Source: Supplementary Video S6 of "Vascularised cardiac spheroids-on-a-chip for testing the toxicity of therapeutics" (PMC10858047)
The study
The authors make spheroids from human iPSC-derived cardiomyocytes, primary human cardiac endothelial cells and cardiac fibroblasts (4:2:1, 3800 cells each), embed them in fibrin gel in a PDMS microfluidic chip with human endothelial cells (HUVECs), and test how the spheroids behave when compounds are added through side channels.

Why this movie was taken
It is the untreated, pre-injection recording for the carrier control (0.1% DMSO in medium), to be compared with later recordings of the same condition. It shows a chip culture 10 days after implantation; for the drug tests the spheroid was embedded at the same time as the HUVECs, without added pericytes. Bright field, 10X objective, no fluorescent marker; single panel. The spheroid sits in a 3 mm central culture well. The methods give 60 frames per second for recording, but the playback rate of this file is not confirmed. No clock or scale bar is printed, and no structure is labelled.

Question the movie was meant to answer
Before any injection, is there movement in the spheroid or surrounding gel, where is it, and does it repeat, and how often?

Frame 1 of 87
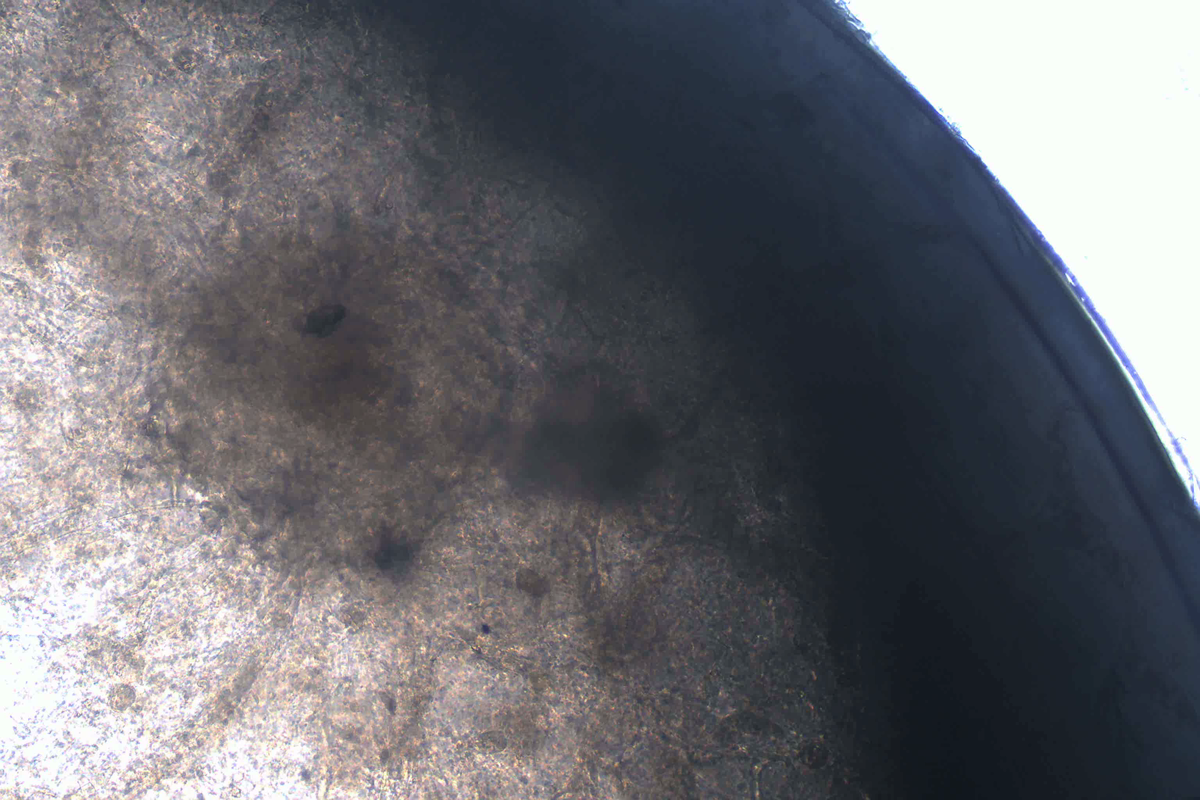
This chip holds a small engineered piece of heart tissue: iPSC-derived cardiomyocytes packed with cardiac endothelial cells and fibroblasts, embedded in fibrin alongside HUVECs that can assemble into vessel-like networks. The cardiomyocytes are the motor. In such cells generally, spontaneous depolarisation lets calcium in, the sarcoplasmic reticulum releases more, and sarcomeres shorten; gap junctions pass the excitation on, so coupled cells twitch together. Fibroblasts and matrix would carry that pull into the gel, so contraction should show as a brief displacement that recoils and recurs. This recording sets the baseline before the 0.1% DMSO carrier: whether the tissue moves, where and how often.

At day 10 the gel is densely populated, with fine elongated cells or fibres running through it. The broad, diffuse darkening around a small compact dark body is probably the spheroid, where thicker tissue absorbs and scatters light; its lack of a sharp border fits cells spreading into the fibrin, though defocus would also blur it. The darker smudge nearer the well edge could be a second tissue mass or something out of focus. The dark curved band is probably the well wall. Without a label, vessels cannot be told from fibroblast strands, and one frame cannot show whether the tissue is contracting or at rest.

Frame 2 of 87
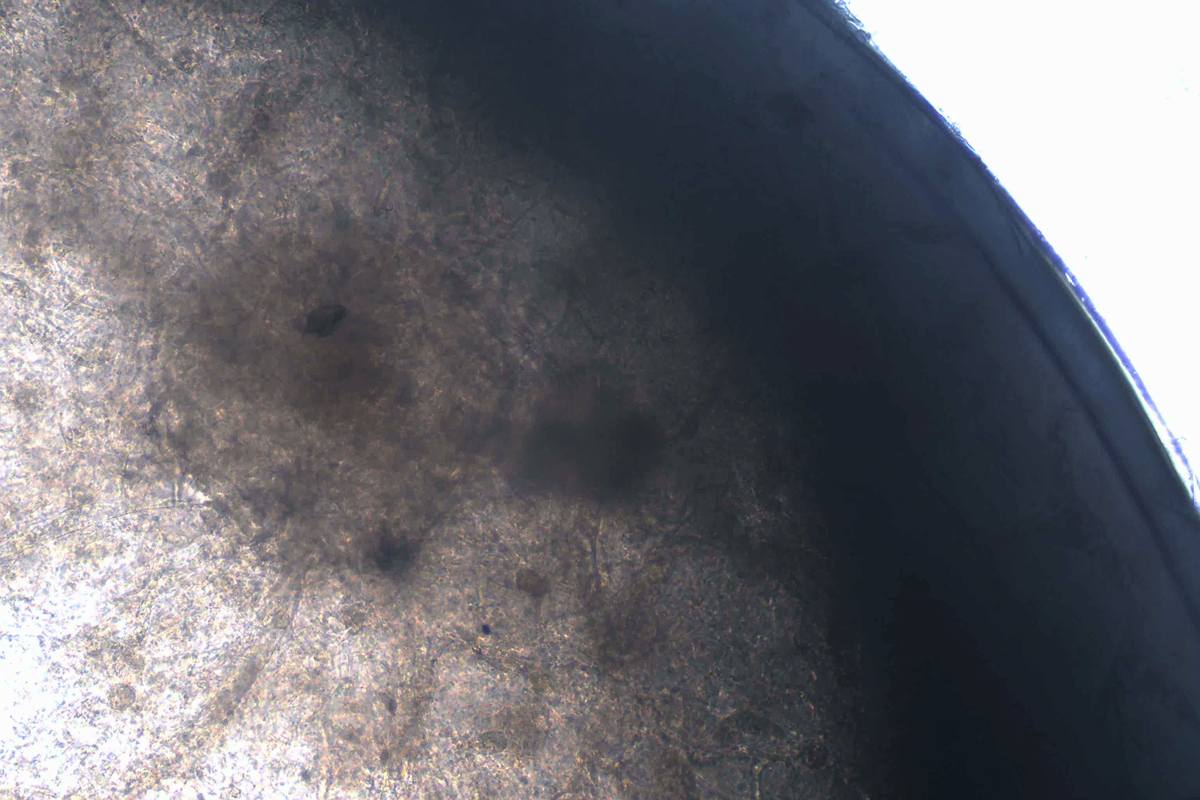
The spheroid recoils over this one step, so the recording probably opened with the cardiomyocytes still shortened. Gel around much of the mass moves away from it, while tissue inside its outer flank, away from the well wall, slides back toward the interior. A small bright gap between strands on that flank widens and brightens. The shifts are tiny, roughly 1% of the spheroid's width or less, but neighbouring regions move in a smoothly varying pattern, as elastic matrix would when a pull is released. The compact dark body hardly moves, perhaps because pulls balance there or because it lies outside the moving layer.

In such cells generally, relaxation follows as calcium is pumped back into the sarcoplasmic reticulum and cross-bridges detach; neither is reported here. If the file preserved 60 frames per second, most of the recoil would take about 17 ms, whereas a cardiomyocyte twitch typically lasts hundreds of milliseconds, so the file probably samples time more coarsely. One recoil gives no rate.

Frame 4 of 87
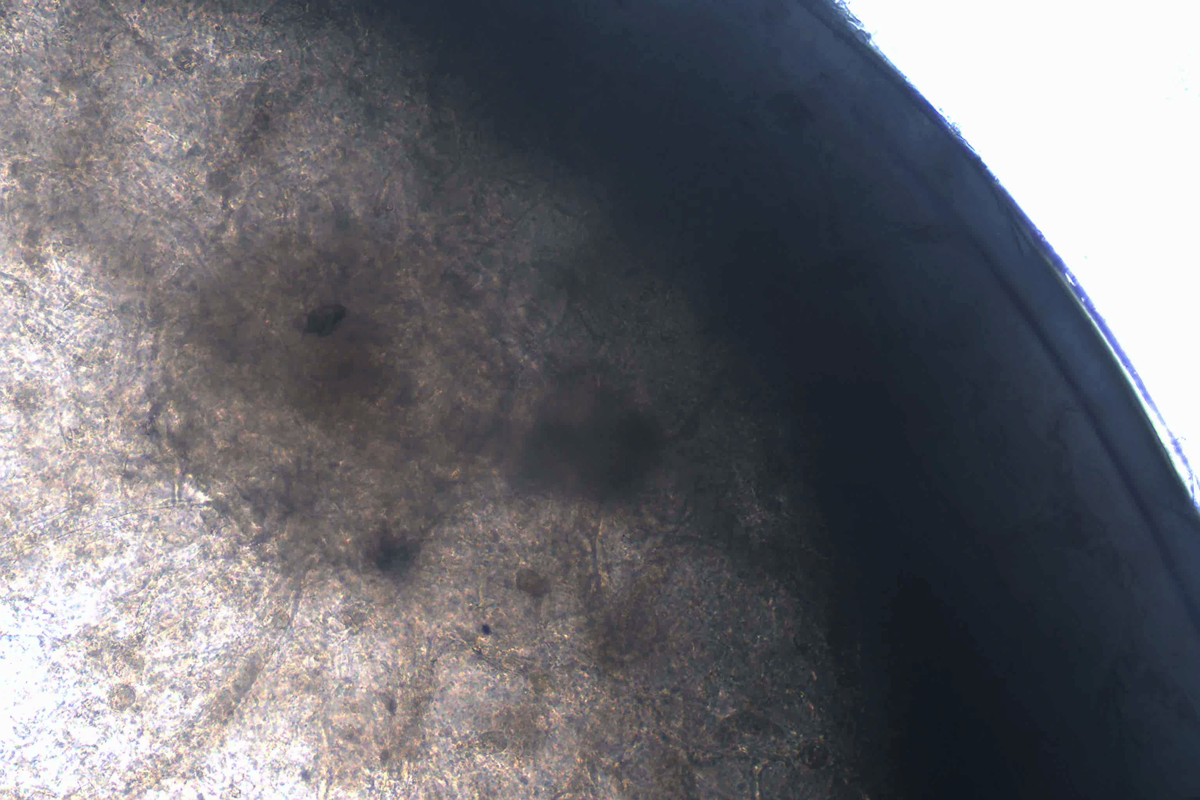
The spheroid settles into its relaxed state. Over these two steps the tissue and gel creep a little further the same way, by about a tenth of a full beat's excursion, then hold. The bright gap at the outer flank, away from the well wall, stays open and the strands beside it are not drawn together. The compact dark body, the clump at the mass's border and the particle in the gel keep their spacing to within a fraction of a percent.

A fast recoil followed by a slow tail is what stretched fibrin and fibroblast matrix would give after the cardiomyocytes let go, though the cells' own late relaxation would look the same. The near-stillness is therefore probably diastole, the pause in which such cells generally keep calcium low and drift back toward threshold. A second contraction is still needed to show that the movement repeats.

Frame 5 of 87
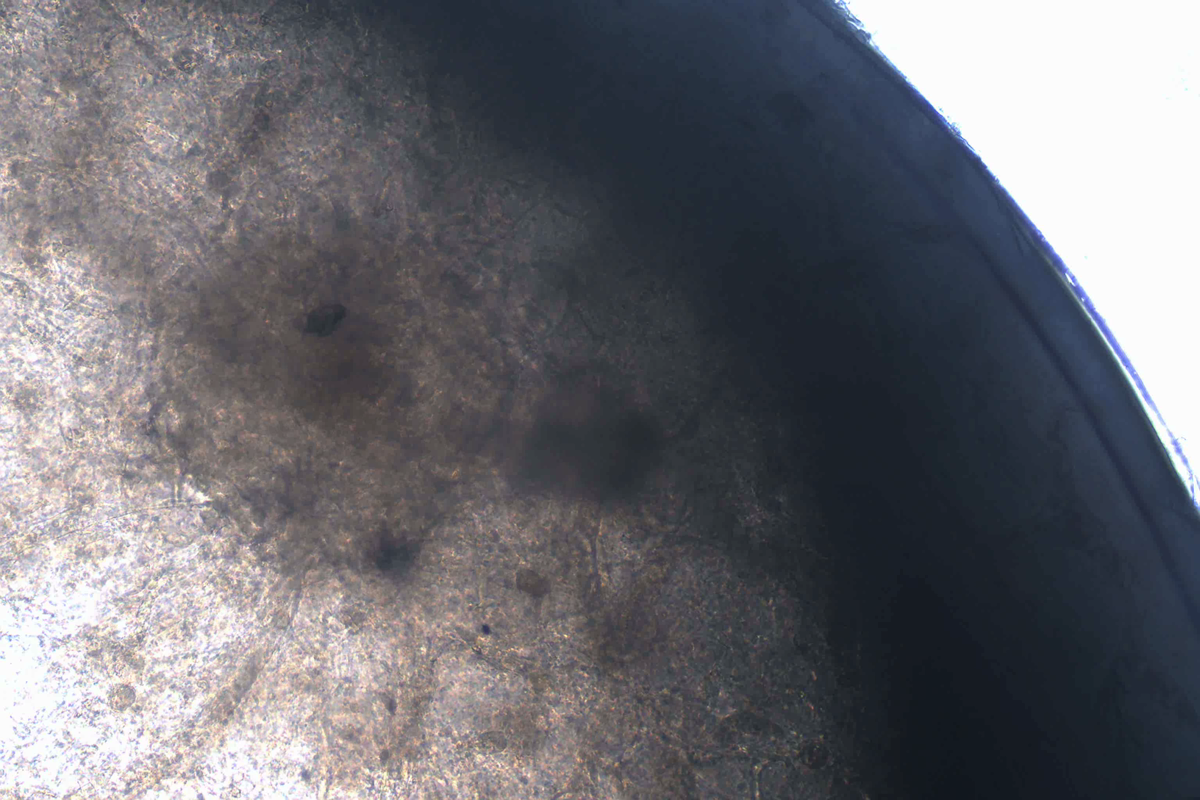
The spheroid remains relaxed through this step. The gap at its outer flank stays fully open, and the compact dark body, the clump at the border and the fine strands hold their positions. At most, the tissue shifts inward by less than a tenth of a full beat, too little to call an onset. With sarcomeres slack, the surrounding fibrin carries only its resting tension.

A long, tapering strand that runs from the border into the gel past a rounded, cell-sized body is a useful place to look for the next beat. If the strand is tied to the spheroid, a contraction should tug its near end toward the mass, while the rounded body farther out moves less. No such gradient appears here. The strand could be a fibroblast process, an endothelial sprout or aligned fibrin; its attachment to the beating cells is a guess. After the recoil at the start, a pause between beats is now likelier than a silent tissue.

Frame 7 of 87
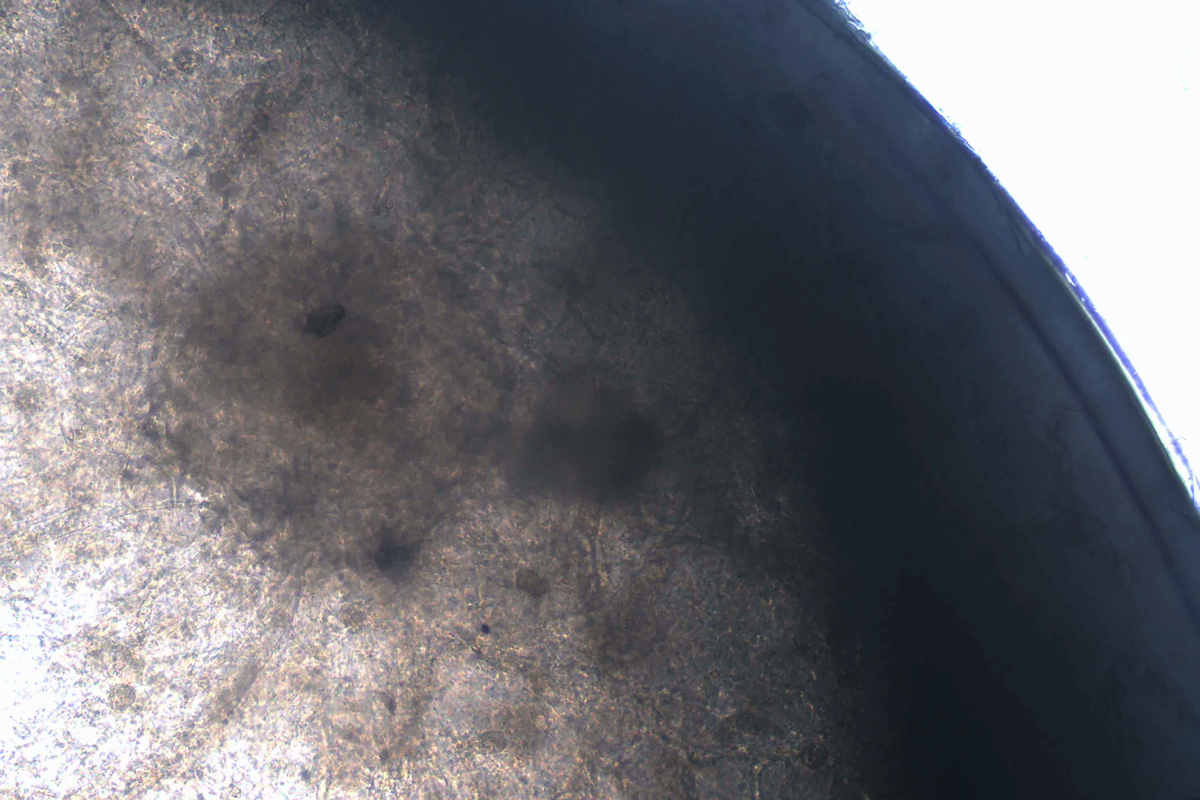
The spheroid contracts. In the first of these two steps most of the surrounding gel is drawn toward it, and the second step holds that shortened state. On the outer flank, away from the well wall, the tissue shifts outward to meet the incoming gel, so the strands close up and the bright area of the gap between them falls by about 40%. The particle in the gel moves toward the mass and closes slightly on the border clump. The gel beside the near part of the tapering strand is pulled in, while gel far beyond hardly moves, the decay expected when a force spreads through an elastic matrix.

Distant regions shift within the same step, so the cardiomyocytes probably fire together through gap junctions, though sampling is too coarse to see a wave. The compact dark body barely moves. The excursion is under 1% of the spheroid's width, so this is weak but tissue-wide beating; fibrin and fibroblasts probably take up part of the pull. Focus or brightness flicker would not produce such an ordered, decaying pattern. After the opening recoil, this is the second contraction.

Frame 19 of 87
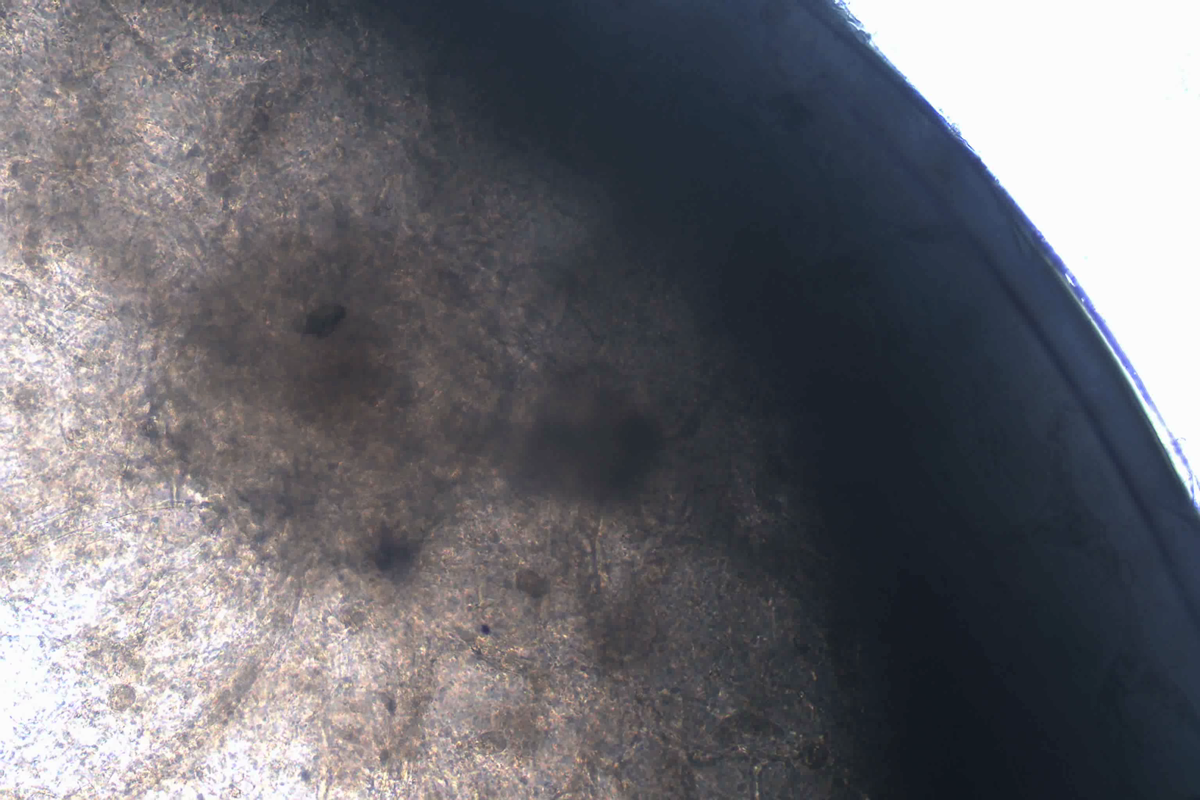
The spheroid completes one full beat in this interval and is contracting again at its end. It relaxes over frames 8 and 9, contracts sharply at frame 12, rests through frames 14 to 16, begins shortening at 17 and reaches its peak at the current frame. Each time the gel is drawn inward, the gap on the outer flank narrows and the same tissue recoils along the same paths. This return without net shortening is what distinguishes beating from fibroblast-driven compaction, which pulls steadily and far more slowly.

The onsets at frames 6, 12 and about 17 to 18 lie roughly six frames apart, the first sign of a regular pacemaker. At 60 frames per second that would mean about 10 beats per second. Human iPSC-derived heart tissue is far slower: one organoid study had a baseline of 30 beats per minute (PMC5618030). The file probably samples time more coarsely, so the rhythm is clear in frames but not in beats per minute.

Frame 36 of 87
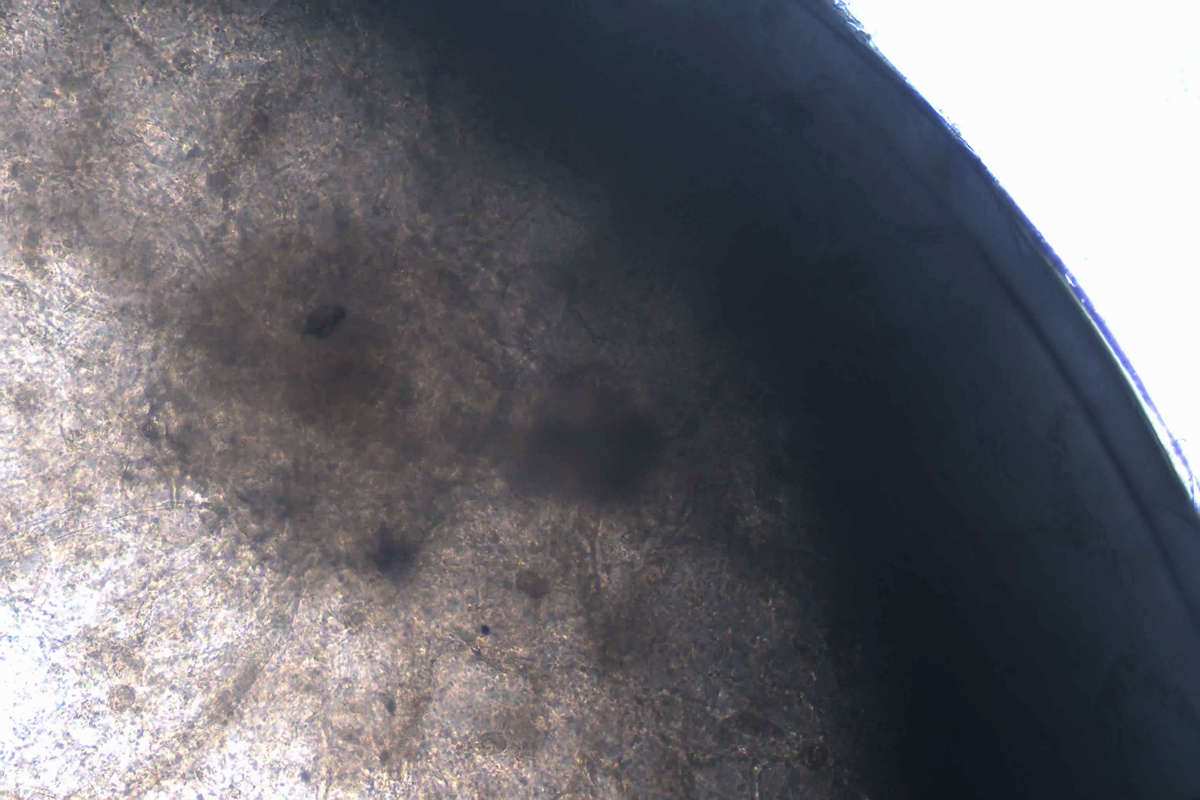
The spheroid keeps a steady beat. It recoils by frames 20 and 21, contracts at frame 24, again at 29 to 31, and is shortened once more in the current frame. The onsets are five to seven frames apart. Each contraction pulls most of the nearby gel inward and narrows the gap on the outer flank, where movement is among the strongest, while gel far from the mass stays put. The movement is therefore not a shake of the chip, which would carry everything together.

The current frame nearly matches the previous contracted state in frame 19, so each twitch shortens the tissue to a similar degree and the stretched matrix restores it. Similar peaks suggest that much the same cardiomyocytes are recruited each time. Some contracted phases last one frame longer than others; because the file repeats about one image in four, this need not mean that the twitch itself varies. The compact dark body remains nearly motionless, perhaps where opposing pulls cancel.

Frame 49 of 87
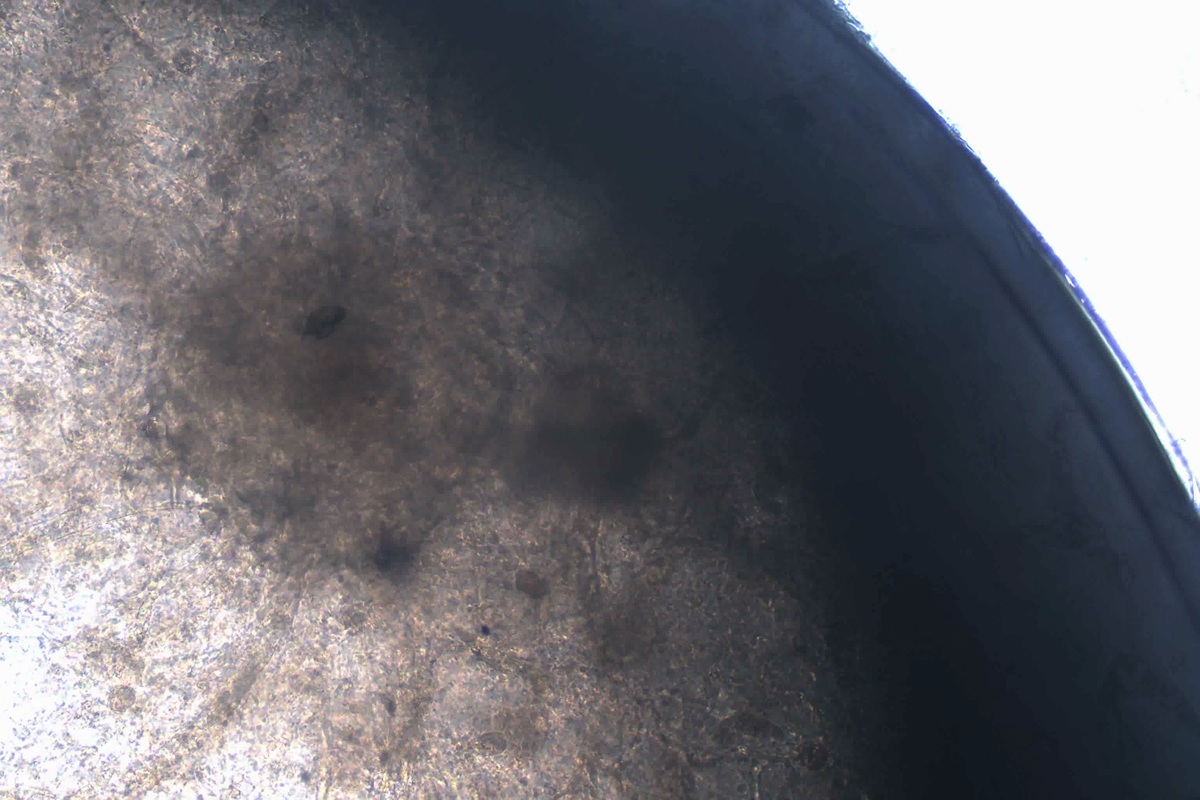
The spheroid beats twice more with the same spatial pattern. The contraction under way at frame 36 ends by frames 38 and 39; the tissue rests, contracts sharply at 42, rests through 44 to 46, starts to shorten at 47 and is near its peak in the current frame. The outer flank, the gel and the border clump switch state together, which fits cardiomyocytes electrically coupled into one beating unit rather than a few cells tugging at the margin.

The rest phase is about as long as the shortened one or a little longer. In such cells generally, calcium is cleared and the membrane drifts back toward threshold during this pause. The contracted state closely matches the one in frame 36, so there is no sign of progressive compaction or of failure to relax. Why the flank away from the well wall moves so strongly is uncertain: it may hold more muscle, be softer, or simply be in better focus. The interval remains five to seven frames, and beats per minute stay unknown.

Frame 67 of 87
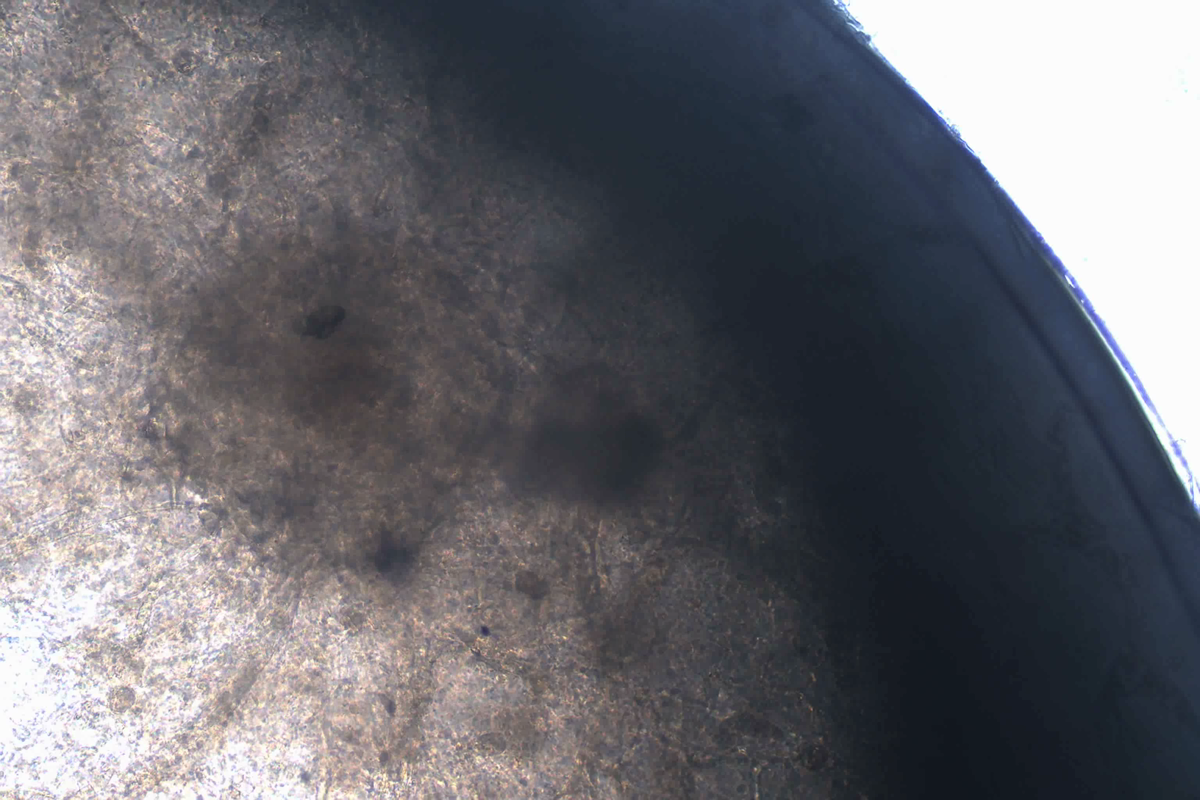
The spheroid continues to beat at an unchanged pace and strength. After relaxing by frames 50 and 51, it contracts at frames 54, 59 to 61 and 66 to 67, still about six frames apart, and the current frame catches it at its peak. The gap on the outer flank is narrow again, the gel particle is drawn toward the mass, and the border clump and particle sit slightly closer together than at rest.

The size of the shared movement is within about 5% of that at the start, which argues against fatigue, contracture or a failing calcium supply over this short recording. Onset is quick, usually within one or two steps, and the final part of relaxation is slower. In cardiac muscle generally, activation can be quick and relaxation is paced by calcium removal and elastic recoil, although a file this coarsely sampled cannot separate those steps. Fine texture softens as the tissue moves, but the ordered inward displacement is not explained by softening alone.

